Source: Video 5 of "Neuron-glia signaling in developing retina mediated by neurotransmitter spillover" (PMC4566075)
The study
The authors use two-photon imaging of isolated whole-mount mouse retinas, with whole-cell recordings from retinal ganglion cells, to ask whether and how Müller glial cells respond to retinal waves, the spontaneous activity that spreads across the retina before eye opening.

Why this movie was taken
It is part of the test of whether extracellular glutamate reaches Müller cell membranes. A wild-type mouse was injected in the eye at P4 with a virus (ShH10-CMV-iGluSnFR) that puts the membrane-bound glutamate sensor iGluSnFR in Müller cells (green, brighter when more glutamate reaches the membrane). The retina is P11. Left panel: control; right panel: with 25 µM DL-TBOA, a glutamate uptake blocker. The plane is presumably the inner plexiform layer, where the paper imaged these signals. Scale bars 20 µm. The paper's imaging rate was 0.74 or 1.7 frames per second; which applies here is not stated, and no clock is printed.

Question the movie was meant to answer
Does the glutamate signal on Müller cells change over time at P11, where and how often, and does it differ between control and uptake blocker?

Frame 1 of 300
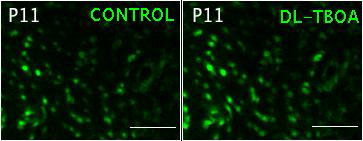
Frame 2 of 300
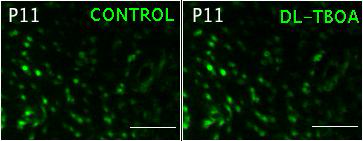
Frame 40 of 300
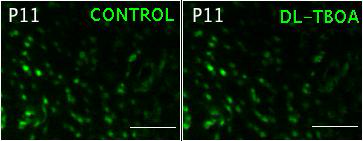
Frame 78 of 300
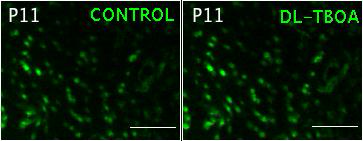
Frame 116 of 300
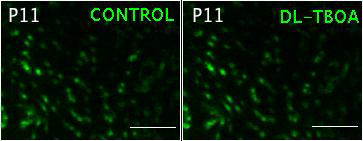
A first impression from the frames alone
Uptake block changes how often glutamate surges reach the glia far more than how large they are or how fast they clear. Seen: 11 clear surges in DL-TBOA against one in control over 300 frames. The single control surge (about 50% above rest) lies within the DL-TBOA size range and fades within two to three frames, much like the DL-TBOA surges. Known: if the blocker only slowed clearance, larger and longer signals would be the expected main effect. Inference: partial block may lower the threshold for glutamatergic release events or waves, for example through spillover excitation between bipolar cells, so that more events occur. Waves too weak to show in control may also become visible. One field and coarse sampling limit this.

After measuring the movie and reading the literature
Uptake blocker makes glutamate surges reach glia more often
In one retina at P11, surges of glutamate that lit at least half of the Müller glial processes came 12 times with uptake blocked and once in the control run, a direction of change that the source paper already reports.

Two limits come first. The control holds a single large event, so the claim that uptake block changes surge size and clearance less than frequency cannot be tested here. And no measurement in these movies tests the proposed mechanism, a lower threshold for release through spillover between bipolar cells.

What is seen is the frequency difference. In one P11 field, surges lighting at least half of the Müller processes occur 12 times in 300 frames of DL-TBOA and once in 300 control frames. The ratio falls to 17 v 3 if events in 10% of processes count, and to 21 v 5 at 5%. Resting brightness is equal and the control panel registers its own 47% surge, so scaling and focus do not explain it, although control focus drifts more.

Size and decay lean, if anything, against the reader. The control event is inside the TBOA range, but 8 of 9 TBOA surges have longer fitted time constants and 5 of 8 have larger median process peaks, at about 0.85 s per frame.

Why more often? Neuronal glutamate peaks rise from 3 to 10 in Video 4, and the ganglion cell in Figure 4B goes from about 9 to 22 inward currents, counted by eye. So waves themselves become more frequent in these examples, though the P11 calcium example in Figure 3G shows little such rise. The paper adds that participation per wave rises from 6% to 31%. Both probably contribute. I could not confirm coupling wave by wave: as plotted, 5 of 12 glial surges fall near a ganglion cell current, about chance; 11 of 12 do after an ad hoc 6% rescaling. Zebrafish work supports bipolar-cell initiation through NMDA receptors, but mouse waves at P9 persist in D-AP5.

The frequency result is already in the paper. Video 5's TBOA panel is the recording in Figure 4B: fifteen bars align with surges to within about a frame. The text reports shorter intervals and Figure 4D plots them. A 2021 paper states that TBOA raises wave frequency and glial signals.

A caution: the video's control panel does not match the Figure 4B control trace at any of 13 bars, and its near-total surge is absent there. It is probably a different control run, so 12 to 1 is not an effect size. Video 1's P11 TBOA panel is a 300-frame sequence shown twice.

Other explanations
1. Unchanged wave rate, only more glial signals per wave (the reader's refuter): about 5%. Against: RGC and neuronal glutamate event rates rise. For: participation does rise; Fig 3G (P11 calcium) shows a similar number of RGC currents in control and TBOA (by eye), so the rate rise is not obvious in every example.
2. Focus, brightness or scaling artefact: about 3%. For: stronger control drift. Against: equal baselines, synchronous brightening, and the control's own 47% surge.
3. The video's control run is unrepresentative and inflates or distorts the contrast: about 40% for size, about 3% for direction. For: it does not match the Fig 4B control trace, though the TBOA panel matches its trace.
4. Clearance is slowed but hidden at about 0.85 s per frame: about 35%, compatible with the main explanation. For: 8 of 9 TBOA time constants exceed the control one. Against: the difference is about a frame or less in most, with one control event.

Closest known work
Nearest: PMC4566075 (source, opened): same TBOA recording, shorter inter-transient intervals and more MC participation at P11. Left over: only event size and decay, which one control event cannot settle.
PMC8806189 (eLife 2021, opened): TBOA 'subsequently increases retinal wave frequency and wave-associated Müller glial calcium transients'; 25 µM probably acts via neuronal EAATs. Same reading as the finding's; calcium rather than glial iGluSnFR.
PMC5025778 (zebrafish, opened): DL-TBOA facilitates bipolar-cell and RGC waves and reveals otherwise rare iGluSnFR waves; waves need presynaptic NMDA receptors. Differs in species, dose (50 µM) and sensor targeting.
PMC4861735 (review, opened): TBOA synchronises ON and OFF ganglion cell input; wave rate not addressed in the passages read.
Blankenship et al. 2009: not opened (the id I tried is not in the open collection).
Nothing about event frequency is left as new.

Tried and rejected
Duplicate or spliced frames in the main movie: none. One event shared by both panels at 295-296: the panels differ in image and focus history, and 11 of 12 TBOA surges have no control partner. Matching the video control to the Fig 4B control trace: failed at 13 of 13 bars. Video 1 P11 TBOA as 6 events per 600 frames: rejected, looped (frame i v i+300 differ by 0.05 v 1.75 grey levels). Wave-by-wave glia-RGC matching from the figure: no better than chance as plotted (5 of 12 v 4.4), 11 of 12 only after an ad hoc rescaling. Block-based participation in Video 1 P9 gave 3 v 2 rather than 7 v 6, same conclusion. RGC traces were read by eye, not digitised.

